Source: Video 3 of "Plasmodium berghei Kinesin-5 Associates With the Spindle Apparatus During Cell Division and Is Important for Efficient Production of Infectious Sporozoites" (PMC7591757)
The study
The authors delete the gene for the motor protein kinesin-5 in P. berghei, a rodent malaria parasite, and also tag the protein with GFP, to ask where it sits and what it does at each stage of the life cycle in mouse and mosquito.

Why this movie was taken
It is the control for a sporozoite motility assay. It shows a sporozoite of the WT-GFP parental line (kinesin-5 gene intact), isolated from mosquito salivary glands 21 days after the infecting feed, mixed with Matrigel and sealed under a cover slip. A companion movie shows the deletion line. Single panel, differential interference contrast with a 63x objective; no fluorescence is shown, so grey levels are optical contrast, not a marker. The methods give one frame every 2 s for 100 cycles, about 3.3 min; no clock is printed. The white bar is unlabelled; it is probably 5 µm, as in the related figure. Which end is apical is not marked.

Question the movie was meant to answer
Does a control sporozoite move in Matrigel, and if so, how?

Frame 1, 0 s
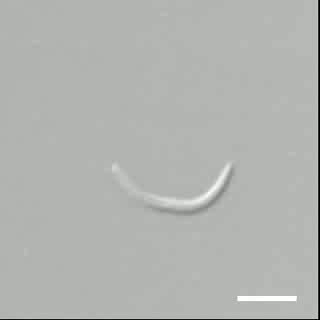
This cell is a single salivary-gland sporozoite, the stage a mosquito injects into skin, which must glide through tissue to reach blood and then the liver. It has no flagellum. In sporozoites generally, myosin A anchored in the inner membrane complex beneath the plasma membrane drives short actin filaments rearward. These filaments are coupled to surface adhesins such as TRAP, so when the adhesins grip the surroundings the cell slides forward. Subpellicular microtubules run back from the apical polar ring and help hold the body in a stiff, polarised crescent, which is why gliding sporozoites tend to follow circles on flat surfaces and helices in gels.

Matrigel supplies a three-dimensional matrix to grip, and the movie tests whether this motor works in a parasite with kinesin-5 intact, setting the baseline for the deletion line.

Here the sporozoite is a smooth, slender, intact crescent, about 12 to 13 µm along its arc if the bar is 5 µm, as expected for a mature form. The fainter arm lies nearly along the optical shear, or may tilt out of focus, so it need not be thinner. One frame cannot show whether the cell is gliding or which end leads.

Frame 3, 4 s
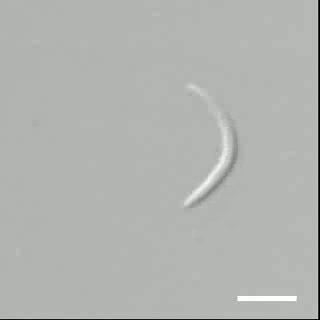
The sporozoite is gliding actively, with the end now heading the arc in front, presumably the apical one because sporozoites generally move that way. Both ends advance at about 2 µm/s if the bar is 5 µm, typical of salivary-gland sporozoites. The cell turns about a quarter of a circle, anticlockwise in this view, in 4 s, with similar progress in each 2 s step.

Its tail passes over places the mid-body occupied earlier, so the cell slides along its own curved track. That fits adhesins gripping the surroundings while myosin A drives actin rearward; passive drift would be unlikely to keep the body on its track. The crescent bends unevenly, with a straighter rear by 4 s, so the cortex is stiff but flexible.

The faint stretch has shifted from tail to front, where the body has the same orientation, supporting an optical cause. A quarter turn cannot distinguish a circle from a helix.

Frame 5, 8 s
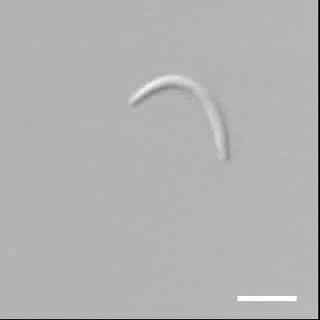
The sporozoite keeps gliding anticlockwise with the same end leading, but more slowly. Both ends average about 1.3 µm/s if the bar is 5 µm, and the second 2 s step is shorter than the first. It turns only about 60 degrees, so turning falls in proportion to travel and the path radius stays near 5 µm. This suggests that body shape sets the curve, while motor output and adhesion turnover set the pace. In other work, sporozoite speed fluctuates as adhesion sites form and release, which probably explains the slowing, though tilt in depth could shorten the projected path.

The tail again follows the mid-body's earlier track. The bend at mid-body at 4 s stays roughly in place as the rear slides through it, leaving the rear straighter, and the front now curves smoothly. The flexible body probably conforms to gripped contacts in the gel. A circle or a helix remains possible.

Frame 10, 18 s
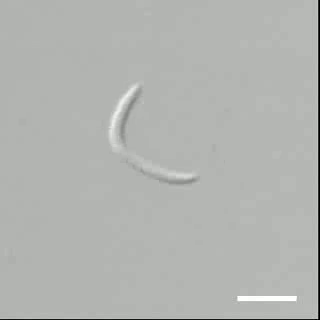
The sporozoite glides on without reversing and has nearly closed its loop. Both ends cover about 11 µm in 10 s, assuming the 5 µm bar, so the average falls to about 1.1 µm/s; the final 2 s step is faster at the front and the rear together. No pause is resolved, so the motor keeps working while grip and release probably vary its pace.

The cell turns about 150 degrees, and its front is now within roughly 3 µm of where its tail lay at 8 s. Path radius is nearer 4 µm, so curvature is not fixed by body shape alone. From 14 s a sharp bend stays almost stationary in the gel while the body slides through it, strengthening the idea of local contacts or matrix constraint bending a flexible cortex. Fading where the body aligns with the optical shear may exaggerate that bend, and explains its apparent shortening at 12 s.

Near-closure favours repeated circling, but depth change, and thus a helix, remains possible.

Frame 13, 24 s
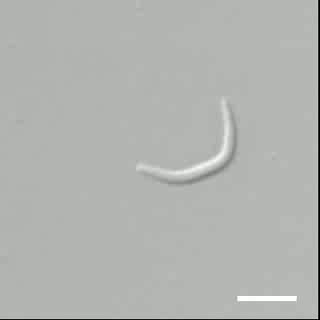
The sporozoite keeps gliding anticlockwise with the same end leading, again in a burst followed by slowing: both ends move at nearly 2 µm/s in the first step, then at about 1 µm/s by the last, assuming the 5 µm bar. Its visible length stays near 13 µm, so tilt probably explains little of this slowing. Front and rear slow together, as expected if the whole body shares one balance of motor drive and adhesion release, though neither is visible here.

The cell turns roughly 100 degrees, bringing the total past one full revolution, so sustained circling in projection is now established; a shallow helix is not excluded.

The tail slides out through the earlier sharp bend, which stays put in the gel until the tail has passed. Ahead of it, the body forms two new bends that also stay nearly fixed as it moves through. This strengthens the view that a flexible cortex conforms to a locally set track, probably through adhesion or matrix constraint.

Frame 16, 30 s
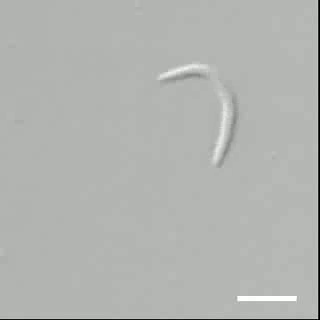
The sporozoite keeps gliding in the same direction with the same end leading. It turns about another quarter of a circle, bringing the total to roughly one and a third revolutions. Both ends average about 1.1 µm/s, assuming the 5 µm bar. They show no clear shared burst this time: the front is quickest in the first step and the rear in the last. So the motor keeps driving without a resolved pause, but the two ends need not keep exactly the same pace.

The sharp bend behind the middle now opens by 26 s, and the rear shifts slightly inward and straightens as it passes. This qualifies the earlier fixed-track view: a bend can relax before the tail clears it, probably as a local contact releases and the elastic cortex recoils. Adhesion turnover is not visible, and gel yielding could look similar.

Ahead, the body forms a new bend. Its faint stretch stays in place where the body again aligns with the optical shear, so it need not be a constriction.

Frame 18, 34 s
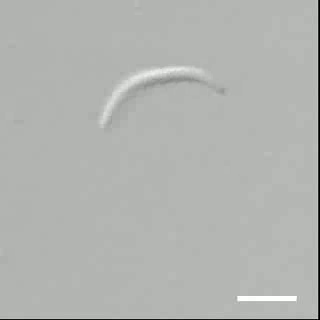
The sporozoite speeds up and continues anticlockwise with the same end leading. Both ends average about 1.6 µm/s, assuming the 5 µm bar, up from about 1.1. The gain is shared and slightly larger in the second step, most clearly at the rear, so drive or adhesion release has probably become more favourable along the whole body. The cell turns another 70 degrees or so, reaching about one and a half revolutions.

The crescent opens as it speeds up. Its ends move from roughly 9 to 10.5 µm apart while its arc stays near 13 µm, and path radius returns to about 5 µm. The rear slides through the bend seen at 30 s, which stays put in the gel, but the front half settles slightly outside the path its tip took. That again suggests a track that is gripped but not rigid, with an elastic cortex relaxing once a tight contact passes. The thin, dark tail lies where the mid-body also faded, so the taper is probably optical.

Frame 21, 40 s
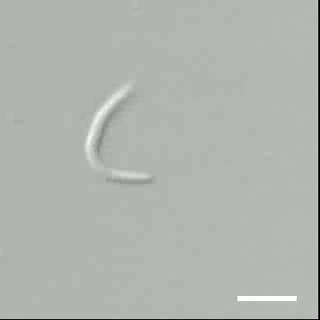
The sporozoite keeps gliding anticlockwise with the same end leading and turns almost another quarter-circle, to about one and three-quarter revolutions. Assuming the 5 µm bar, both ends slow to about 1 µm/s or just under in the first step, then hold about 1.5 µm/s for the next two. The recovery is shared, so adhesion release has probably eased along the whole body, with myosin drive continuing; neither is visible.

The curve is now concentrated toward the front. By 40 s the leading third has swung into a hook while the rear is nearly straight, bringing the ends from about 10.5 to 8 µm apart without clear shortening. The tip probably meets a new contact or gel constraint and bends the flexible cortex, setting a track for the rest to follow. The tail still follows the earlier body track closely, while the front half again settles slightly outside its tip's path. The tail regains normal thickness by 36 s, and the gap near the hook fits shear-aligned fading rather than a constriction.

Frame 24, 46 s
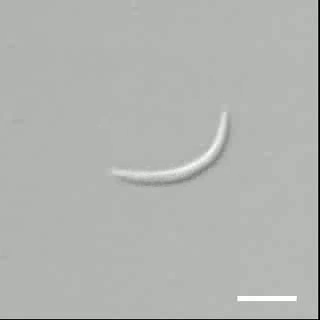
The sporozoite nearly stalls at the front, then accelerates into its fastest gliding so far. Assuming the 5 µm bar, the front advances at only about 0.5 µm/s in the first step while the rear makes about 0.9. Both then speed up, to roughly 1.3 to 1.8 µm/s and finally about 2.5. This is stop-and-go gliding: a contact near the tip probably holds the front while the motor keeps driving the rear, then releases. In other work on soft flat gels, traction is greatest at the rear and weakest at the front, and speed peaks when the peak force drops (PMC12884444), so a contact at the rear may also let go here. Adhesion sites and force are not visible, and a soft obstacle in the gel could act similarly.

The hook stays nearly fixed in the gel while the rear slides through it, and the tail has just cleared it by 46 s. The crescent then opens, its ends parting from about 8 to 11 µm while its arc stays near 13 µm, as expected of an elastic cortex leaving a tight bend. A new bend forms behind the tip. The cell turns another 105 degrees or so, reaching about two revolutions in the same direction, which confirms persistent circling in projection.

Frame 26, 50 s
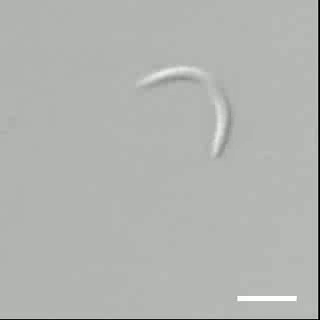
The sporozoite sustains its fast run instead of slowing after the release at 46 s. Both ends average about 2.3 to 2.4 µm/s, assuming the 5 µm bar, and stay closely matched through both steps. Elastic recoil from a freed tip would probably fade quickly, whereas the cell travels about 9 µm, roughly two-thirds of its length, so continued myosin A drive with rapid adhesion turnover is the likelier cause, although neither is visible. The cell turns another 110 degrees or so, reaching about two and a third revolutions, at a path radius near 5 µm.

The rear still follows the earlier body track as the crescent tightens, its ends closing from about 11 to 9 µm with the arc still near 13 µm. The front lays down a new bend, which stays in place while the following body slides into it. The apparent break there at 50 s matches the faint stretch at 48 s, so it is probably shear-aligned fading, not a constriction.

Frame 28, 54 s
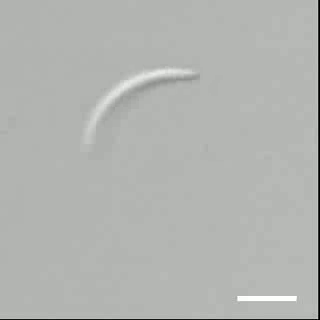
The sporozoite's fast run eases but does not stop. Both ends average about 2 µm/s in the first step and about 1.8 in the second, assuming the 5 µm bar, down from about 2.3 to 2.4. They stay closely matched, unlike at 46 s when the front stalled first, so a single obstacle at the tip is unlikely; more probably, adhesion release or motor drive becomes slightly less favourable along the whole body. The fading front tip could tilt or lie along the shear, leaving some uncertainty in its speed.

The cell turns another 75 degrees or so, passing two and a half revolutions in the same direction. The bend ahead of the middle at 50 s stays put until the tail slides past it. The crescent then opens to a smooth arc, its ends parting from about 9 to 11 µm with visible length still near 13 µm, again suggesting elastic relaxation. The region that looked broken at 50 s is now continuous, and the tail, nearly invisible at 52 s, reappears, confirming fading rather than constriction.

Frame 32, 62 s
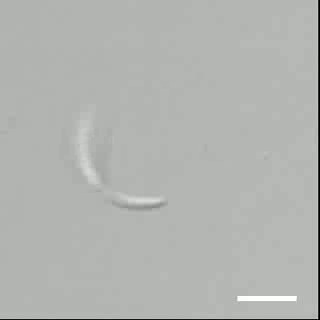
The sporozoite makes its first near-stop of both ends, then breaks into another fast run, a clearer stick-slip cycle than at 46 s. Assuming the 5 µm bar, both ends first glide at about 1.8 µm/s. The front then drops to about 0.4 µm/s while the rear still makes about 0.9, and by 58 to 60 s both manage only about 0.3.

As the rear catches up, the mid-body bows about 1 µm outward, off its track, and the ends close from about 11 to 9 µm. The bowed stretch blurs while both ends stay sharp, so it probably arches out of the focal plane as well. With negligible inertia at this scale, this suggests that rear drive is loading a flexible cortex against a held tip until the forces balance; the contact itself is not visible.

In the last step the front leaps at about 2.3 µm/s and the rear at 1.7, while the mid-body springs back inward and the rear in turn blurs, leaving its speed less certain. Release probably adds elastic recoil to myosin drive. The cell turns about 95 degrees, past two and three-quarter revolutions in the same direction.

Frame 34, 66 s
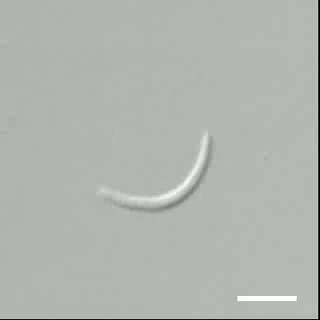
The sporozoite keeps running after breaking free, so the release at 62 s led to sustained gliding, not just a recoil. Assuming the 5 µm bar, both ends average about 1.9 µm/s and travel roughly 7.5 µm, over half a body length. Elastic energy stored in the bowed body would probably be spent sooner, so continued myosin A drive with rapid adhesion turnover is likelier, though neither is visible.

The rear is slightly quicker in the first step (about 2.1 against 1.7 µm/s) and the front in the second. The faint tail at 62 s makes this difference uncertain, but the mid-body does not bow out again, so no strong load is evident.

The rear slides through a bend that stays fixed in the gel, and the tail has just reached it at 66 s. The front forms a new, smooth curve. The cell turns about 80 degrees, completing roughly three revolutions in one direction, at a path radius still near 5 µm.

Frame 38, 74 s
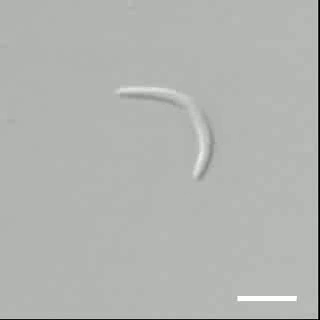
The sporozoite's run gives way to another slow-and-recover phase, milder than the near-stop before 62 s. Assuming the 5 µm bar, both ends first glide at about 2.2 µm/s. By 70 s the front drops to about 0.7 while the rear still makes 1.1, and by 72 s both manage only about 0.5 to 0.6. In the last step the front leads the recovery at about 1.1 µm/s, with the rear near 0.8.

The rear again slows after the front and restarts more gently, so resistance probably builds toward the front and then eases while myosin drive continues. The faint tip at 68 s leaves the first lag less certain. This time the mid-body shows no large outward bow, so compressive load is probably lower, or the body is better gripped along its length.

A bend behind the leading third stays put as the body slides through it, while the front straightens ahead. The cell turns about 105 degrees, passing three and a third revolutions without reversing.

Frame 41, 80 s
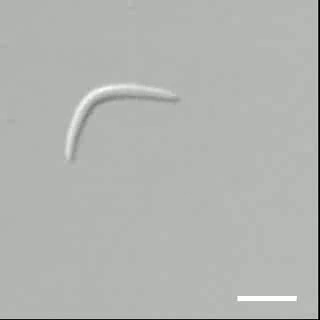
The sporozoite completes its recovery gradually, not in a leap. Assuming the 5 µm bar, both ends glide at about 0.9 to 1.0 µm/s, then about 1.1, and finally about 1.9, staying closely matched. At 62 s the front jumped ahead of the rear and a bowed body sprang back; here the mid-body shows no recoil. That fits the milder slowing before it, and suggests that resistance eased along the whole body, probably through faster adhesion release under continued myosin A drive, rather than one tip contact breaking. Neither process is visible, and the tail's fading at 78 s, where it aligns with the shear, leaves its last two speeds less certain.

The old bend stays put in the gel until the tail clears it by 80 s, leaving the rear nearly straight. Meanwhile the front, straight at 74 s, curves again and sets a new bend that the following body enters. The cell turns about 75 degrees, passing three and a half revolutions in one direction.

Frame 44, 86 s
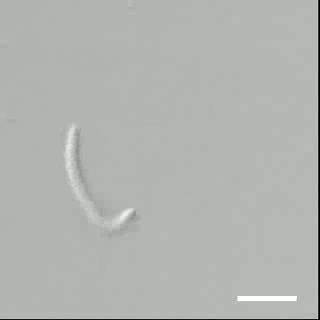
The sporozoite accelerates, then its leading end stops while the rear keeps coming, and the front third buckles outward. Assuming the 5 µm bar, both ends first glide in step at about 1.6 µm/s, then 2.2. In the last step the front shifts only about 0.5 µm in total, while the rear still advances at about 1.3 µm/s. Arc length stays near 12 to 13 µm, but the ends close from about 10.5 to 9 µm as a hook forms behind the tip, over 1 µm outside the path laid down at 84 s.

This hook is therefore not simply a bend set by the advancing tip. As before 62 s, rear drive is probably compressing a flexible cortex against a held front, but here the load bends the body close to the tip, perhaps because the rear is better gripped; on soft flat gels sporozoites pull hardest at the rear (PMC12884444). Active tip reorientation or gel yielding could look similar, and shear-aligned fading may sharpen the kink. The cell turns about 95 degrees, to just over three and three-quarter revolutions in one direction.

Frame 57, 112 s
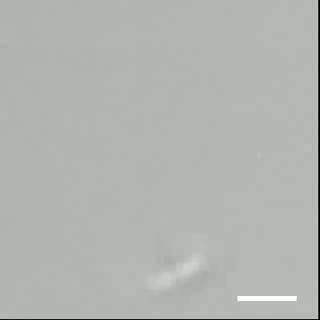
The sporozoite abandons its anticlockwise circling and moves through depth, with the same end apparently leading. At 90 s it is sharp near the tail and toward the front but lost between, so the body arches out of the focal plane. By 94 s its front emerges as a thin arm pointing away from the old loop; by 104 s it has curled back clockwise in a blurred hairpin, and the rear follows out of focus by 108 s. Because front and then rear blur, the cell's own movement explains this better than focus drift alone.

The tail keeps advancing at about 1 µm/s in projection to 104 s, assuming the 5 µm bar, so myosin drive probably continues. From 108 to 112 s the blurred body barely shifts, but a pause cannot be told from motion in depth.

The hook at 86 s, read as a held, buckling front, may instead have begun this reorientation. A new grip or a gap in the gel could redirect the flexible tip; this is not a clean helix.

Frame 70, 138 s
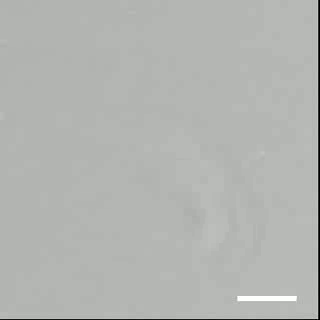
The sporozoite resumes circling, but now clockwise in this view and away from the focal plane. To 116 s the only distinct stretch of the blurred body hardly shifts. By 116 to 118 s, however, a faint front reaches up the next flank while the rear draws in, so the cell was probably gliding on largely unseen rather than held. By 120 s it is a defocused arc on that flank, then it passes over the far side by 130 to 134 s and down the opposite flank by 138 s. That is about three-quarters of a turn in 22 s. The loop's radius is about 5 to 6 µm, assuming the 5 µm bar. Its pace looks uneven, but video compression holds back faint detail and renews it at 120 s, so bursts cannot be read safely here.

So myosin-driven gliding probably survived the turn, while the cell changed its plane and sense of circling. The motor need not have reversed. In other work sporozoites follow helices that appear right-handed in uniform gels and circle mainly in one sense on flat supports (PMC12884444). A curved, chiral cell that flips over, or keeps its helical handedness while heading the other way in depth, would therefore appear to circle oppositely. Blur hides which end leads, so reversed polarity is not excluded.

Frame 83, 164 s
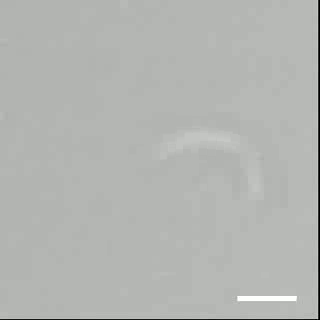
The sporozoite keeps circling clockwise and rises or sinks back toward the focal plane. It slows on the near flank between 142 and 146 s, sweeps through the bottom of the loop and up the opposite flank by 156 s, then passes over the top, about three-quarters of a turn in 26 s. A small fixed speck stays recognisable while the body sharpens, so movement in depth is more likely than refocusing alone.

By 160 to 164 s both ends can be followed again. They advance together at about 1.1 µm/s, assuming the 5 µm bar, with an arc near 12 µm, and the tail slides onto the earlier body track. The clear crescent shows that the cell came through the turn with its shape and gliding intact, probably still on myosin A drive with continuing adhesion turnover.

Persistent clockwise turning favours a flipped or redirected curved body over a brief deflection. Its return toward focus argues against a steady helix moving away in depth. Because the ends were lost in blur, reversed polarity remains possible.

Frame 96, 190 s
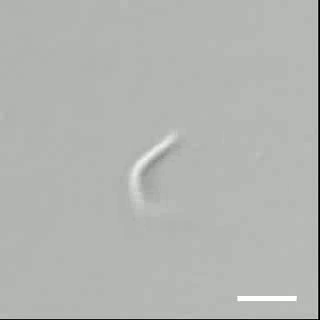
The sporozoite keeps gliding clockwise, turning roughly two-thirds of a circle, but in stops and starts. From 168 to 176 s its rear averages only about 0.5 µm/s, assuming the 5 µm bar, as it moves toward a sharp bend. The front fades out of focus, so its apparent lag and the body's apparent shortening may be partly tilt. By 182 s the blurred body has swept around the bottom at over 1 µm/s, and by 186 s its front half is sharp on the opposite flank.

From 186 to 190 s the tip and faint rear advance only about 1 µm or less, while the mid-body shifts roughly 0.5 µm outward and its bend tightens. This resembles the loading before 62 s: myosin drive probably presses a flexible cortex against a held front, although gel yielding could look similar.

The front now lies sharp near where the body was blurred at 164 s, so the loop probably does not close in depth. A tilted, irregular helix becomes more plausible than flat circling, unless focus drifted.

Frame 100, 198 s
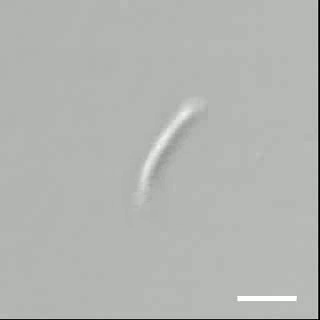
The sporozoite completes another load-and-release cycle and keeps gliding clockwise as the recording ends. To 192 s the tip advances only about 0.3 µm, assuming the 5 µm bar, while the faint tail appears to gain about 1 µm and the mid-body bows roughly 0.4 µm further outward. By 194 s the tip moves on and the mid-body springs back inward. By 196 s the tail has slid out of its hook, and by 198 s the body is a nearly open crescent. Its ends part from about 6 to 10.5 µm while its arc stays near 11 µm, supporting elastic bending rather than shortening. A front contact probably yielded under continued myosin A drive, though neither is visible. The tail hardly moves in the last step, and blurred ends leave speeds uncertain.

This control cell therefore glides throughout most of the movie, in stop-start circles that change plane and sense rather than a clean helix. It sets a baseline, but one cell cannot show whether kinesin-5 is needed.

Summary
A sporozoite glides without a flagellum. In other work, myosin A beneath the plasma membrane drives actin rearward, and adhesins such as TRAP transmit that force to the surroundings, while subpellicular microtubules help keep the body curved and stiff. None of these molecules is visible here.

From 0 to 86 s this cell circled anticlockwise a little over three and three-quarter times with the same end leading. Its path radius was mostly 4 to 5 µm and it commonly moved at 1 to 2 µm/s, if the bar is 5 µm. Its pace was uneven: it ran fast at 46 to 54 s, nearly stopped at 58 to 60 s with its mid-body bowed outward and out of focus, then broke free by 62 s. At 86 s its front hooked. It then moved through depth, largely out of focus, and by 138 s was circling clockwise. It returned near focus by 160 to 164 s, stalled again at 186 to 192 s, and was released by 194 to 198 s.

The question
Yes, this control sporozoite moves in Matrigel. The movie answers that clearly: 0 to 86 s shows sustained gliding along a curved track, with the tail following the earlier body path, which drift would not produce.

How it moves is answered partly. The gait is stop-start circling in projection (near-stop at 58 to 60 s, release at 62 s), with a change of plane and turning sense between 86 and 138 s. A tilted or irregular helix remains possible because depth was not measured. The myosin and adhesin mechanism comes from other work. The deletion-line cell in the companion Matrigel movie also glides, bends and leaves the focal plane, so this pair shows no obvious loss of motility, but one cell of each gives no population rate and cannot show whether kinesin-5 is needed.

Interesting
First, the body bowed outward while the front was nearly held, then sprang back (58 to 62 s and 190 to 194 s). Rear drive may load an elastic cortex against a front contact. On soft flat gels, by contrast, traction is greatest at the rear and speed peaks follow a drop in peak force (PMC12884444), so a rear contact could also be giving way. The bowing is well supported in the first case, the cause only moderately. Traction-force imaging with labelled TRAP, or laser cutting of nearby gel, could separate adhesion from obstruction.

Second, bends often stayed fixed in the gel while the body slid through them (14 to 24 s and 40 to 46 s). Local contacts may therefore steer a flexible body, beyond its built-in curvature. I am fairly sure of the pattern, less of the cause. Fluorescent matrix and varied gel stiffness would test it.

Third, the circling sense switched after 86 s, whereas the control cell in Video 1, whose title does not mention Matrigel, circles about eight times in one sense. Sporozoite helices in uniform gels appear right-handed (PMC12884444), so a flip or a changed heading in depth could do this without motor reversal. The switch in projection is clear, but its cause is uncertain. Fast volumetric imaging with an apical marker would decide.

